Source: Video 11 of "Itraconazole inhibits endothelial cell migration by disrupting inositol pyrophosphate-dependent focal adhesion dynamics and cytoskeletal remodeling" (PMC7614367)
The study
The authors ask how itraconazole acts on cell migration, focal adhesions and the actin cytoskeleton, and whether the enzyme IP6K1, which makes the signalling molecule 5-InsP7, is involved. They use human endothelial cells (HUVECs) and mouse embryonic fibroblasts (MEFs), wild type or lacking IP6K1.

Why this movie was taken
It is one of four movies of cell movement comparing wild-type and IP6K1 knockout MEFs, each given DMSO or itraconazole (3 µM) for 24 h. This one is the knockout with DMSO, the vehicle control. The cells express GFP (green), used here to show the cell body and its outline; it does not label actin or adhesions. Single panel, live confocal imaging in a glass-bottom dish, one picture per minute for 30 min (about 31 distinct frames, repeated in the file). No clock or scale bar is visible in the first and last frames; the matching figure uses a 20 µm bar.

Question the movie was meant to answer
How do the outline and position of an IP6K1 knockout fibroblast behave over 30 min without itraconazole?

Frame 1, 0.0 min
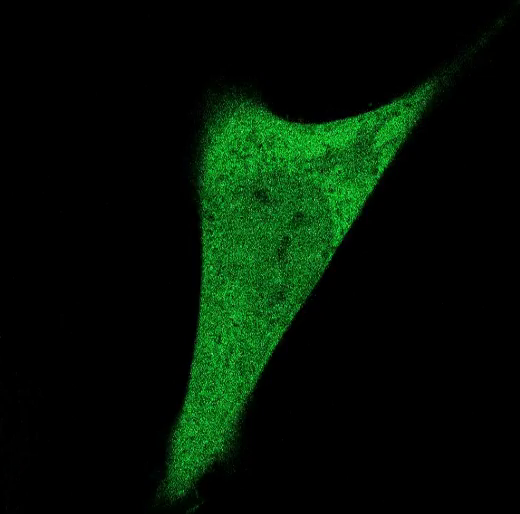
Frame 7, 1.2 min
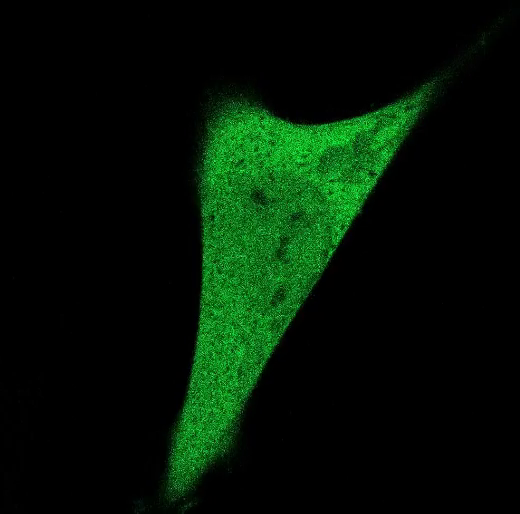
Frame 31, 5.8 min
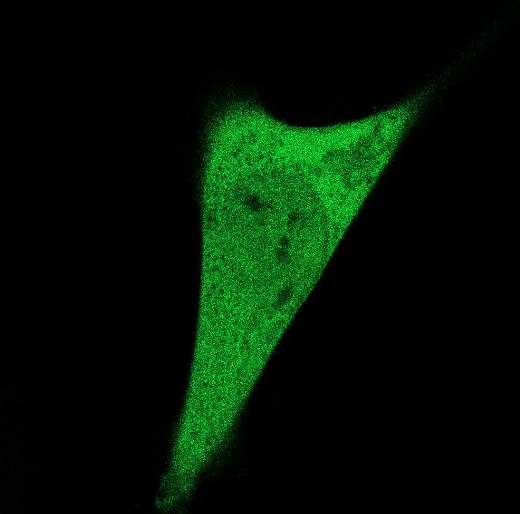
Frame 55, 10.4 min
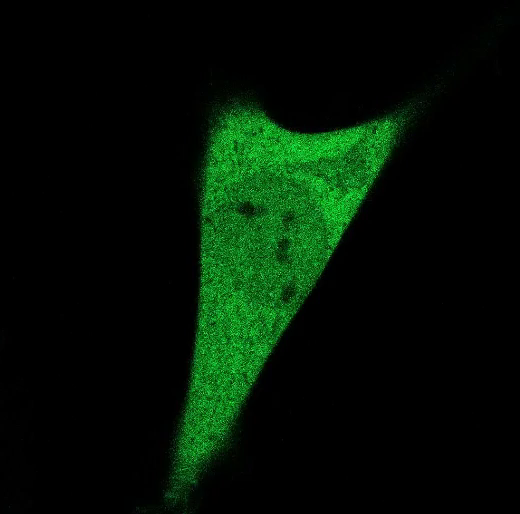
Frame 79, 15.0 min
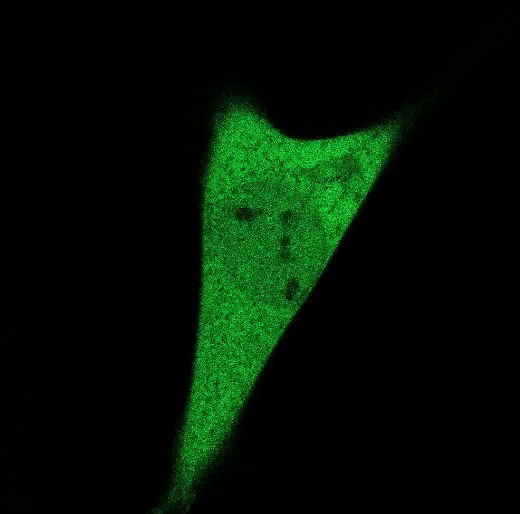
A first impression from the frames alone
The nucleus turns as a unit by about 20-25 degrees, then stops while the cell edge keeps withdrawing. Seen: the nucleolus nearest the blunt corner moves toward the adjacent flank and toward the arm, while the one nearest the arm moves the opposite way. By eye, lines joining different nucleolus pairs all turn in the same sense by similar amounts, so the nucleus rotates rather than individual nucleoli drifting. About half the turn is done by 5.8 min, and little follows after 15 min, although the bowed margin continues to sink to 30 min. Known: fibroblast nuclei can be rotated by dynein on microtubules, while actin cables coupled to the envelope restrain them; 5-InsP7 made by IP6Ks has been reported to support dynein function. Inference: rotation is not a simple readout of edge contraction, and this knockout cell either keeps enough dynein activity to turn its nucleus or has a weakly restrained one. One cell cannot link this to IP6K1.

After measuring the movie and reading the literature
A fibroblast's nucleus turns as its arm retracts
In one mouse fibroblast lacking the enzyme IP6K1, the nucleus turned by about 20 degrees and stopped at about the time one arm of the cell slowed its retraction, but why it turned is untested, and a drug-treated normal cell turned its nucleus about twice as far.

What cannot be settled comes first. These files have no z-stack, no microtubule or actin label with the nucleus, no inhibitor and one knockout cell. The cause of the turn, and any role of IP6K1, are untested.

The turn itself is there, in 1 of 1 knockout nuclei. Four dark spots, taken to be nucleoli, stay recognisable, and a rigid fit gives an anticlockwise turn of about 21 degrees by frame 79, then a plateau between roughly 18 and 23 degrees. All lines between spots turn in the same sense, and leaving out any one spot keeps the answer between 17 and 28 degrees. Matching nuclear texture without choosing spots gives 17 degrees, then almost none. The measured flanks move about 3 pixels at most meanwhile, which excludes stage rotation.

Three details need correction. The movie has 27 distinct pictures, not 31. Just over a third of the turn, not half, is complete by 5.8 min. And the spot pattern shortens by about a tenth, so compression or tilt accompanies the turn.

The first reader inferred that rotation does not simply follow edge contraction. That holds for the bowed margin, half of whose descent comes later. It does not hold for the arm at upper right: about 80% of its retraction is complete when the turn ends, and its speed then falls threefold. Cytoplasm above the nucleus moves down-left during the turn, and the leftward part then stops. Coupling to the arm is the account I prefer, at about even odds. Against it, the arm is fastest at first while the turn is not, and it creeps on after the turn stops. The surrounding cytoplasm fits poorly to any single motion, although one left-flank dot moves with the nucleus.

Of four other movies with a trackable nucleus, one shows a turn of 20 degrees or more: the wild-type cell given itraconazole, about 40 degrees. I did not measure its edges. The wild-type control stays within 6 degrees until late, then turns about 12 degrees the other way as a tail is released, with faint tracks. Two HUVEC nuclei show no net turn. A turn of this size is therefore not limited to knockout cells, but three MEFs cannot measure a genotype effect.

The passages read, Fig. 6B and the supplement text do not mention nuclear rotation. The nearest paper opened describes persistent nuclear rotation in Caco-2 cells and cites it in fibroblasts; impaired dynein transport in Ip6k1-null MEFs is also published. What remains new is one cell's timing.

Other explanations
1. Active dynein/microtubule turning (about 25%). For: nuclear turn without a coherent cytoplasmic turn; imperfect match to arm speed. IP6K1 loss reduces dynein-driven transport in MEFs (PMC5095903), so residual activity would be needed. Against: turn slows with the arm. No marker or inhibitor: untested.
2. Tilt or changed optical section as main cause (about 15%). For: spot contrast rises in the first pictures, the distance between spots 0 and 3 falls from 102 to 88 px, cell edges blur. Against: four spots remain identifiable, all pairs turn the same way, and spot 0 moves about 25 px. No z-stack: cannot be excluded as a contributor.
3. Spots drifting independently (about 5%). For: unequal pair angles. Against: leave-one-out and texture match.
4. Stage, cell rotation or drift (under 3%). Against: measured flank positions move at most about 3 px to t14.
5. Other, including actomyosin-driven chiral rotation as in PMC12387757 (remainder). Anticlockwise in both MEFs with a turn of 20 deg or more, but clockwise late in WT DMSO, so no common handedness is shown.

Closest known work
Nearest opened: PMC12387757 (passages read). Isolated Caco-2 nuclei rotate clockwise about 50 deg/h, depending on actomyosin, with cytoplasm circulating; it cites counterclockwise nuclear rotation in human foreskin fibroblasts. Same: nuclear texture turns as a unit, at a speed of the same order (here about 1.6 deg/picture, roughly 97 deg/h at 1/min, for 14 pictures). Different: theirs persists for hours in round non-migrating cells, with cytoplasm turning too.
PMC5095903 (passages read): Ip6k1-null MEFs have impaired dynein-dependent transport. Same gene and cell type; passages read do not report nuclear rotation.
From memory only, not found by search: Levy and Holzbaur, dynein-driven nuclear rotation in motile fibroblasts; a lead, not opened. If as remembered, it makes fibroblast nuclear rotation itself already known.
Left as new: only the timing, a brief turn ending with arm slowing rather than with the bowed margin, in one cell.

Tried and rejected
First tracker crashed, repaired in a check. Rotational image registration was discarded: its optimiser stuck on the search grid and missed the turn in the main movie, the positive control, so neither its null results nor its apparent HUVEC turns (about 20-26 deg) count. The simpler two-spot track of one of those HUVEC nuclei shows no net turn; the other (left cell) was not tracked again. First WT+itraconazole track had one spot mis-locked and was restarted from t3. KO+itraconazole could not be tested.

